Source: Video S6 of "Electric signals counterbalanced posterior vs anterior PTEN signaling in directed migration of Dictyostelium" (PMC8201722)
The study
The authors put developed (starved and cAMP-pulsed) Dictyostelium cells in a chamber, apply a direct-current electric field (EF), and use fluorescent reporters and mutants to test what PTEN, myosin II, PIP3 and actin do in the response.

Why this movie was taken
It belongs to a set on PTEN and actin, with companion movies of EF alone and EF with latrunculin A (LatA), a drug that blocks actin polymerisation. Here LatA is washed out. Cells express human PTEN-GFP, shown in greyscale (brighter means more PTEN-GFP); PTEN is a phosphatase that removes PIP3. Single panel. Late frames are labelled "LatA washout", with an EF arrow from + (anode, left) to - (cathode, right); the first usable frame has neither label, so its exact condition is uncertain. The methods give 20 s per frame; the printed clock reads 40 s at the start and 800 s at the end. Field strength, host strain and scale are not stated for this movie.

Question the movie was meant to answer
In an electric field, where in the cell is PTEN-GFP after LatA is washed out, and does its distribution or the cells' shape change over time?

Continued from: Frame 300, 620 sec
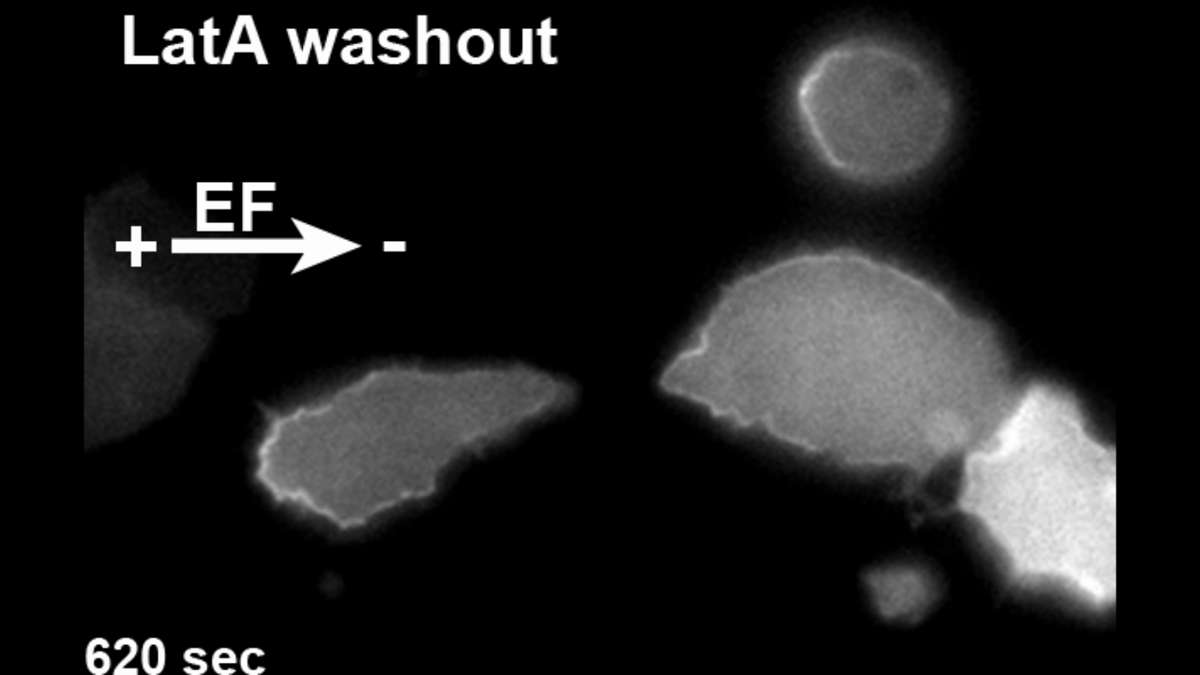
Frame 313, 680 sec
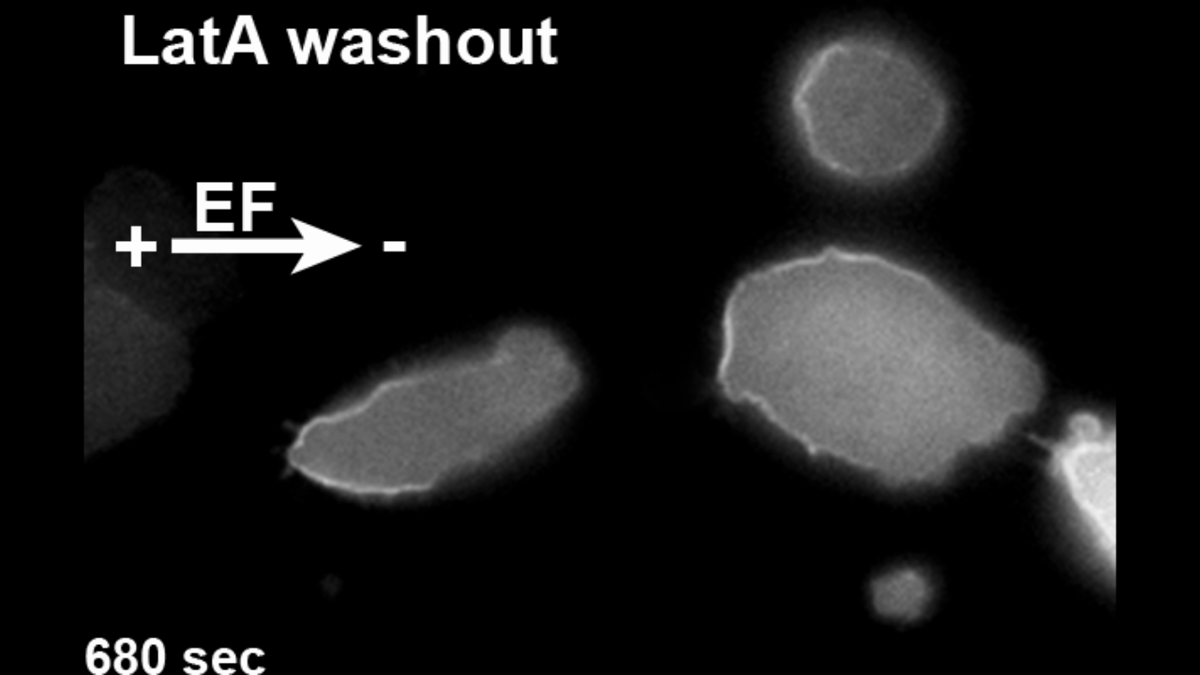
Both crawling cells now advance mainly by pulling in their rears, and PTEN-GFP stays on those rears and flanks while the cathode-facing fronts remain poor in it. The largest cell's pointed tail becomes a rounded, rimmed knob at 640 s. At 660 s the knob is dim and a bright rim crosses its base, and by 680 s only a very faint trace remains outside a smooth PTEN-lined rear further cathodeward. It was probably a contractility-driven bleb that was mostly resorbed, though a thin remnant may have been left on the substrate.

The cell nearest the anode moves its rear steadily while its tapered front spreads into a blunt lobe, barely gaining ground until 680 s. Its rear narrows to a point with short retraction fibres.

The very bright cell overlaps the largest cell at 640 s, then withdraws on a thin tether. The earlier bright patch has vanished, which favours overlap over stable internalised material. The round cell keeps its crescent without migrating; its dark spot disappears by 660 s, consistent with a contractile vacuole emptying.

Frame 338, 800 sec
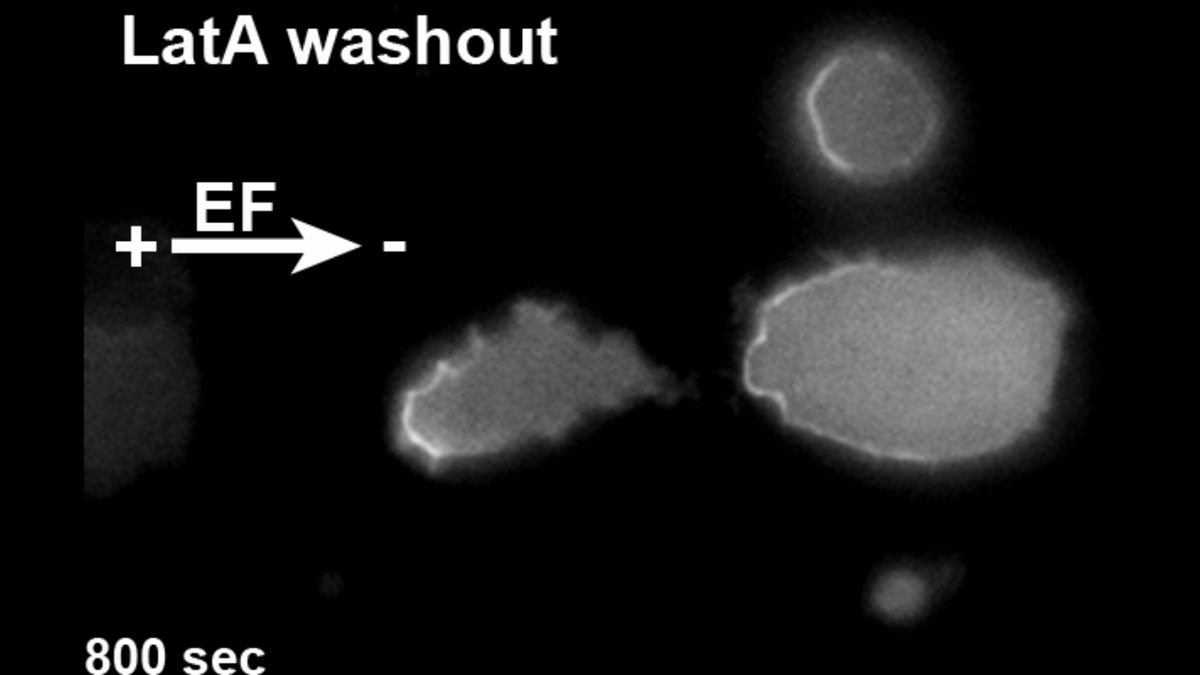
The cell nearest the anode and the largest cell meet, and both come through with PTEN-GFP-rich rears. The anode-side cell extends a PTEN-poor process that reaches the largest cell's rear by 720 s, then withdraws it while its own PTEN-lined rear keeps advancing cathodeward. It ends shorter, with a bright rear cap, so the front was lost but the polarity kept. The largest cell's rear changes briefly: at 740 s it tapers toward this contact with little rim PTEN-GFP, then rounds up and is lined again by 760 s. That could be a brief contact-triggered protrusion, adhesive pulling or overlap. Its cathode-side front spreads into a broad, PTEN-poor edge, and its rear catches up only by 800 s.

The round cell keeps its crescent without migrating, so PTEN asymmetry still does not ensure movement. Its crescent has pointed within about 20 degrees of the anode since 180 s, with the anode half roughly 1.4-2.3 times brighter. In other work, PTEN crescents in latrunculin circulate around the cell with a period near 6 min (PMC3199247), so over ten minutes at one pole suggests an external cue holds it there. The very bright cell leaves toward the cathode.

Overall, PTEN-GFP shifts from a near-uniform rim at 40 s to the anode-facing rear by 180 s and largely stays there as cells reshape. This supports a sustained field response, probably confining PIP3 and actin assembly to cathode-side fronts, though neither is measured here.

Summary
Dictyostelium cells crawl by keeping PIP3 and branched actin at the front, while PTEN at the sides and rear removes PIP3 and myosin II contracts the rear. Only PTEN-GFP is visible here, so the other parts are inferred from other work. At 40 s, PTEN-GFP lined nearly the whole edge of three unpolarised cells. By 100 s the cell nearest the anode had pushed out lobes, probably as actin reassembled, and the round cell's rim was already somewhat brighter toward the anode. Between 160 and 180 s, PTEN-GFP became strongly concentrated on the anode-facing membrane of all three. The largest cell then migrated toward the cathode, with a PTEN-lined rear and a PTEN-poor front by 340 s. The cell nearest the anode built a broad anode-side cap by 240 s, kept a weaker bias while it rounded and protruded the wrong way until about 480 s, then moved steadily cathodeward with a bright rear by 620 s. Both crawlers came through collisions with this polarity at 800 s. The round cell held an anode-side crescent without migrating.

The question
The movie answers this partly. The location is clear: after washout PTEN-GFP concentrates on anode-facing membrane, becoming the rear and flanks of crawling cells, and cathode-facing fronts have little. Distribution and shape both change: compare the near-uniform rims at 40-160 s with the crescents at 180 s, the elongated largest cell at 340 s and both polarised crawlers at 620 and 800 s. The response is uneven, since the cell nearest the anode is only weakly polarised at 340 s, loses its rear rim at 480 s, and the round cell barely changes shape. In the companion LatA movie, cells stay round and their rims show only weak asymmetries that do not hold one side, which supports a need for recovering actin. Few cells are shown, times of washout and field onset are unknown, and there is no field-off or reversed-field period, so the movie alone cannot prove the field or actin recovery caused the shift. The reporter is human PTEN, which in another study showed no obvious membrane localisation in Dictyostelium (PMC6203803), so native PTEN may differ.

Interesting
All three cells switch to strong anode-side PTEN in the same 20 s interval (160-180 s), long after protrusion restarted. That suggests a shared trigger acting on a bistable PTEN-PIP3 system, as proposed elsewhere (PMC6203803). I am confident of the timing, unsure of the trigger. Imaging many cells at 1-2 s intervals with the field onset marked would test this.

The round cell keeps an anode-side crescent from 180 to 800 s without migrating. Its fixed direction differs from the wandering rims in the LatA movie, so it may have regained enough cortical actin to hold PTEN asymmetry but not enough protrusion or adhesion to crawl. The pattern is firm, the cause is not. Reversing the field while imaging PTEN, an actin reporter and substrate contact would test it.

Some anode-side protrusions lose rim PTEN-GFP and regain it within about 20-40 s (420-440, 480-500 and 580-620 s), but not always by retracting: the lobe at 460 s and the end at 620 s are lined while still extended. PTEN return may help end protrusions, or merely follow, and thin edges can look dim. Imaging PTEN with PIP3 and a membrane marker, plus acute PTEN recruitment, would separate these.

Protrusions withdraw within 20-60 s of touching another cell in three cases (480-500, 560-600 and 720-780 s). Contact may locally inhibit protrusion while the field sets direction. Confidence is low from three events; many collisions scored with and without a field would test it.

